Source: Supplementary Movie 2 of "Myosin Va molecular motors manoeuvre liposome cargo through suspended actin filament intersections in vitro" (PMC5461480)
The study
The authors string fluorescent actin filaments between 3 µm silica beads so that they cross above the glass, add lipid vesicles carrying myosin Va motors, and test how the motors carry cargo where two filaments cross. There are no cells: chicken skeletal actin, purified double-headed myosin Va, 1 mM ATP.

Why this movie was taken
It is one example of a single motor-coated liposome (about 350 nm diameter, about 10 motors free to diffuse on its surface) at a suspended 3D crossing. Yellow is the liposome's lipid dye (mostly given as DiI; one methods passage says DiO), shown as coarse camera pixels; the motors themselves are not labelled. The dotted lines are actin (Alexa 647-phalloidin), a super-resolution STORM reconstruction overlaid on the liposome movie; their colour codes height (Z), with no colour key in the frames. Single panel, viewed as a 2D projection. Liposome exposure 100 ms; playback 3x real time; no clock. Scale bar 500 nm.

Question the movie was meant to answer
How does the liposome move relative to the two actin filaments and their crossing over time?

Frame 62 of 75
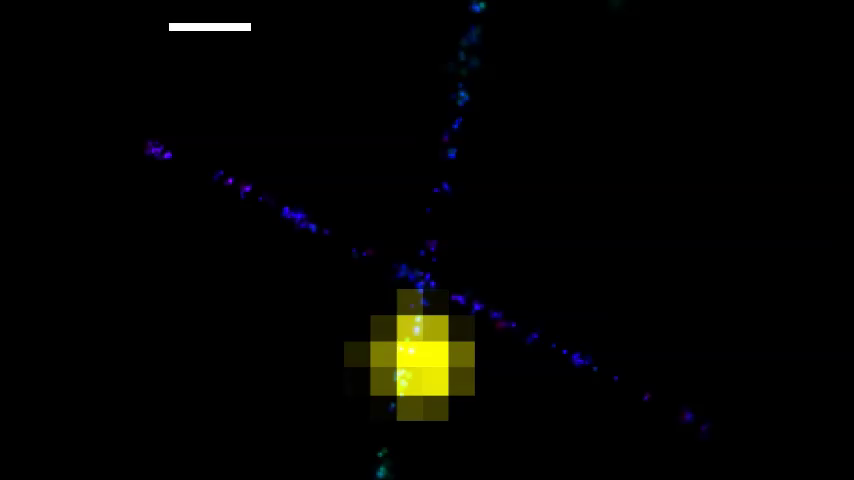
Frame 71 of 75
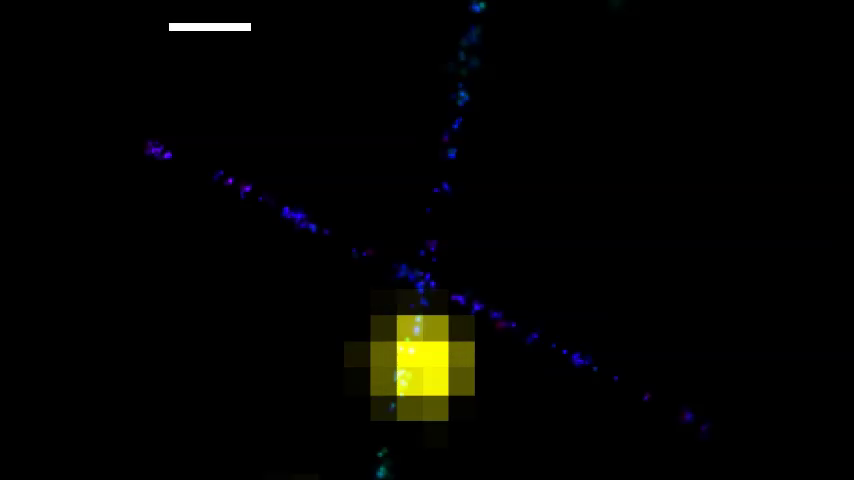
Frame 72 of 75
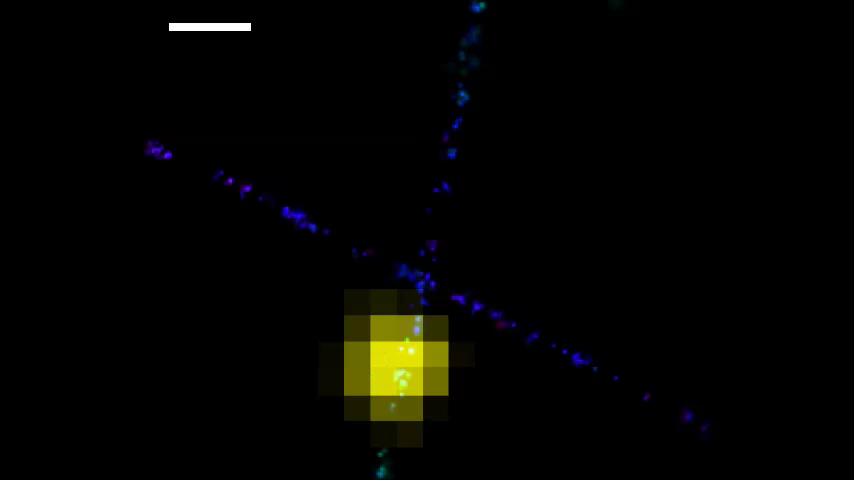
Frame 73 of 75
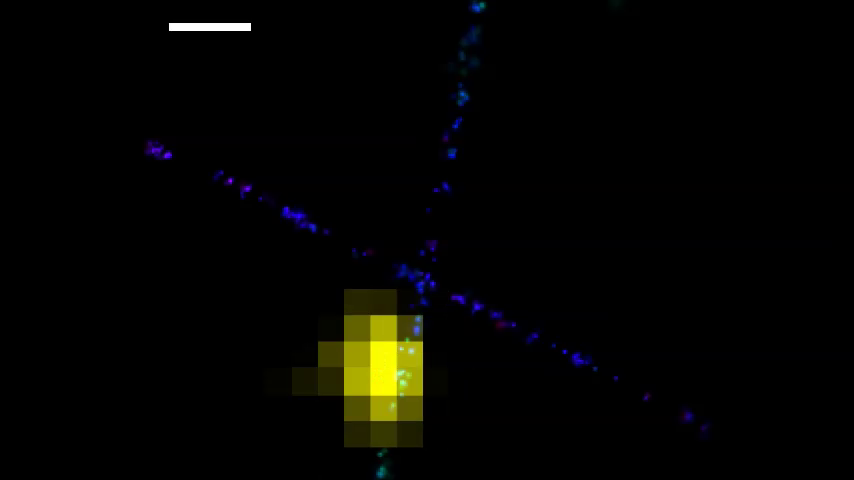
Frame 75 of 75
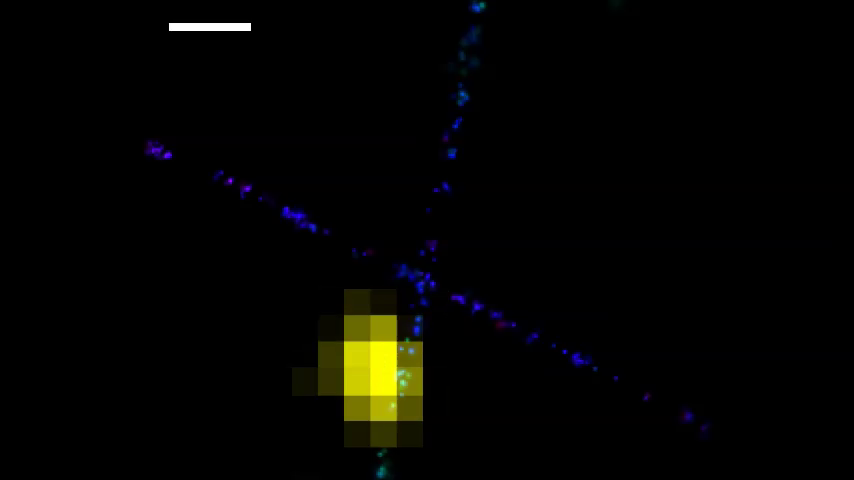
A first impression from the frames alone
The held liposome swings about 0.23 µm across its track in two frames and is caught on the other side. Seen: after a long quiet hold with the vesicle leaning toward the arrival arm, its signal spreads and dims at the peak in frame 72. It then lies on the opposite side in 73 and stays there in 75. Most of the motion is across the filament, not along it. Inference: a load-bearing attachment may have let go, so the vesicle pivoted or rolled around its remaining motors. This would be a visible release of stored tension, and it reverses the lean gained around frames 43-46. A stage shift or actin moving under the fixed overlay could mimic it.

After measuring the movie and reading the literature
Stalled vesicle abruptly shifts across its actin track
In one movie, a motor-coated vesicle that had almost stopped for about nine seconds after turning at an actin crossing suddenly moved about a quarter of a micrometre sideways over its filament, its image changed shape as if its height changed too, and it was still there when the movie ended two frames later.

What cannot be tested comes first. This is one event in one movie. Motors and live actin are invisible, the crop holds no fiducial, and the movie ends two frames after frame 73. The cause is therefore inferred.

The vesicle comes in on one actin filament, turns at the crossing and goes on down the lower arm. It then nearly stops: between frames 25 and 71 it gains 175 nm. Matching the movie to Fig. 1d suggests about 0.2 s per frame, so this is about nine seconds at roughly 20 nm/s, against the reported 423 nm/s.

The first reader's event is real. Between frames 71 and 73 the vesicle centre moves from +95 to -134 nm across the filament, then reaches -163 nm by frame 75, with 94 nm of forward motion during the swing. Four fit settings agree within a few nanometres. The next-largest sideways change in the hold is about 80 nm, the opposite shift at frames 44-46. In frame 72 the peak falls but the total light does not; a vesicle that moved during the exposure reproduces it, although the path is not resolved.

The image also becomes taller: height/width rises from 1.10+/-0.04 to 1.39 and stays there. The assay uses astigmatism, so shape reports height. Read roughly from the paper's calibration, this is a drop of about 50-65 nm. A centre orbiting about 190 nm from the filament and passing over the top would drop about as much. That agreement assumes matching image axes and calibration.

The simplest reading is that the vesicle rolled around its filament when its bound motors changed. The authors' model includes such re-centring, and multi-motor beads on suspended microtubules rotate in place to pass a wall. The stronger claim, release of a tense attachment, is not shown. A tether to the arrival filament was tested by distance and came out against: 298 to 451 nm in projection, beyond the 225 nm reach the paper assumes.

Two artefacts stay open: a combined stage and focus step, despite the drift correction the authors describe, and movement of the filament beneath the static overlay. Normal spiralling is too slow.

None of three other experimental movies repeats it. The only other 3D one has a largest lateral change of 142 nm, in a walking vesicle; a 2D one shows a forward release of about 170 nm. Figures 1-4 do not show the late event. It is a clear single example of a known kind of behaviour. The uncropped film, with support beads, would settle the main doubt.

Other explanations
1. Stage plus focus step (about 18%). For: a single object, no fiducial in the crop at gain 8; an XY and Z step together would give both position and shape changes. Against: authors report drift correction, perfect focus and bead fiducials; the end point is a permitted orbit around the same filament; XY drift alone cannot change the ratio. Not excluded.
2. Live filament moved or slackened under the fixed overlay (about 14%). For: the overlay is static by construction. Against: rigor-bound vesicles on suspended actin scatter only 17-18 nm in XY, filament motion included, but that is without motors pulling. Not excluded; could combine with rolling.
3. Thermal swing on one motor, or start of detachment (about 8%). For: the movie stops at frame 75. Against: frames 73-75 stay at -134 to -163 nm and creep forward.
4. Normal spiral walking (about 3%). Against: pitch about 2.1 micrometres at 423 nm/s needs over 1 s and about 500 nm forward for a quarter turn; here 0.4 s or less and 94 nm.
5. Shape change of the vesicle or a second faint object (about 2%). For: faint extra pixels to the left in frames 73 and 75. Does not by itself explain the displacement of the peak.

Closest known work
PMC6783262 (opened, selected passages; nearest outside paper): beads with several kinesins or dyneins on suspended microtubules rotate to the other side without forward motion to clear a wall, some pausing first, then continue. Same: multi-motor cargo rolling in place on a suspended track. Differs: microtubules, rigid beads, a known obstacle, not described there as an abrupt flip.
PMC5461480 (source, opened): re-centring on motor detachment in the model, measured spiral paths, a 2D vesicle snapping to one filament. Differs: no single experimental lateral flip after a stall in what I read.
PMC9767927 (opened, keyword passages and abstract): kinesin-coated gold nanorods orbit suspended microtubules while yawing, driven by torque; periodic, not a sudden flip.
PMC7876049 (abstract only): helical bead paths on suspended microtubules.
Left as new: one example of a fast sideways shift by a myosin Va liposome on suspended actin after a stall. Searches for later myosin Va liposome network and 3D microtubule crossing papers did not return those papers, so they were not checked.

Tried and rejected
Display autoscaling or bleaching as the cause of dimming: rejected, fitted integrated signal conserved. Fit settings or saturation as the cause of the shift or shape step: rejected, four settings agree. Exact repeated frames: none; an export-time blend in frame 72 cannot be separated from exposure blur. Fiducial search at gain 8: none in frames 70-75; only early haze at upper left in frames 1-5. Free-background fits were degenerate in some frames and were repeated with fixed background. Spiral walking: rejected by speed. Early Movie 3 jumps of 290-1018 nm are tracker failures on dim signal. Tether to the arrival filament: distance test came out against it.

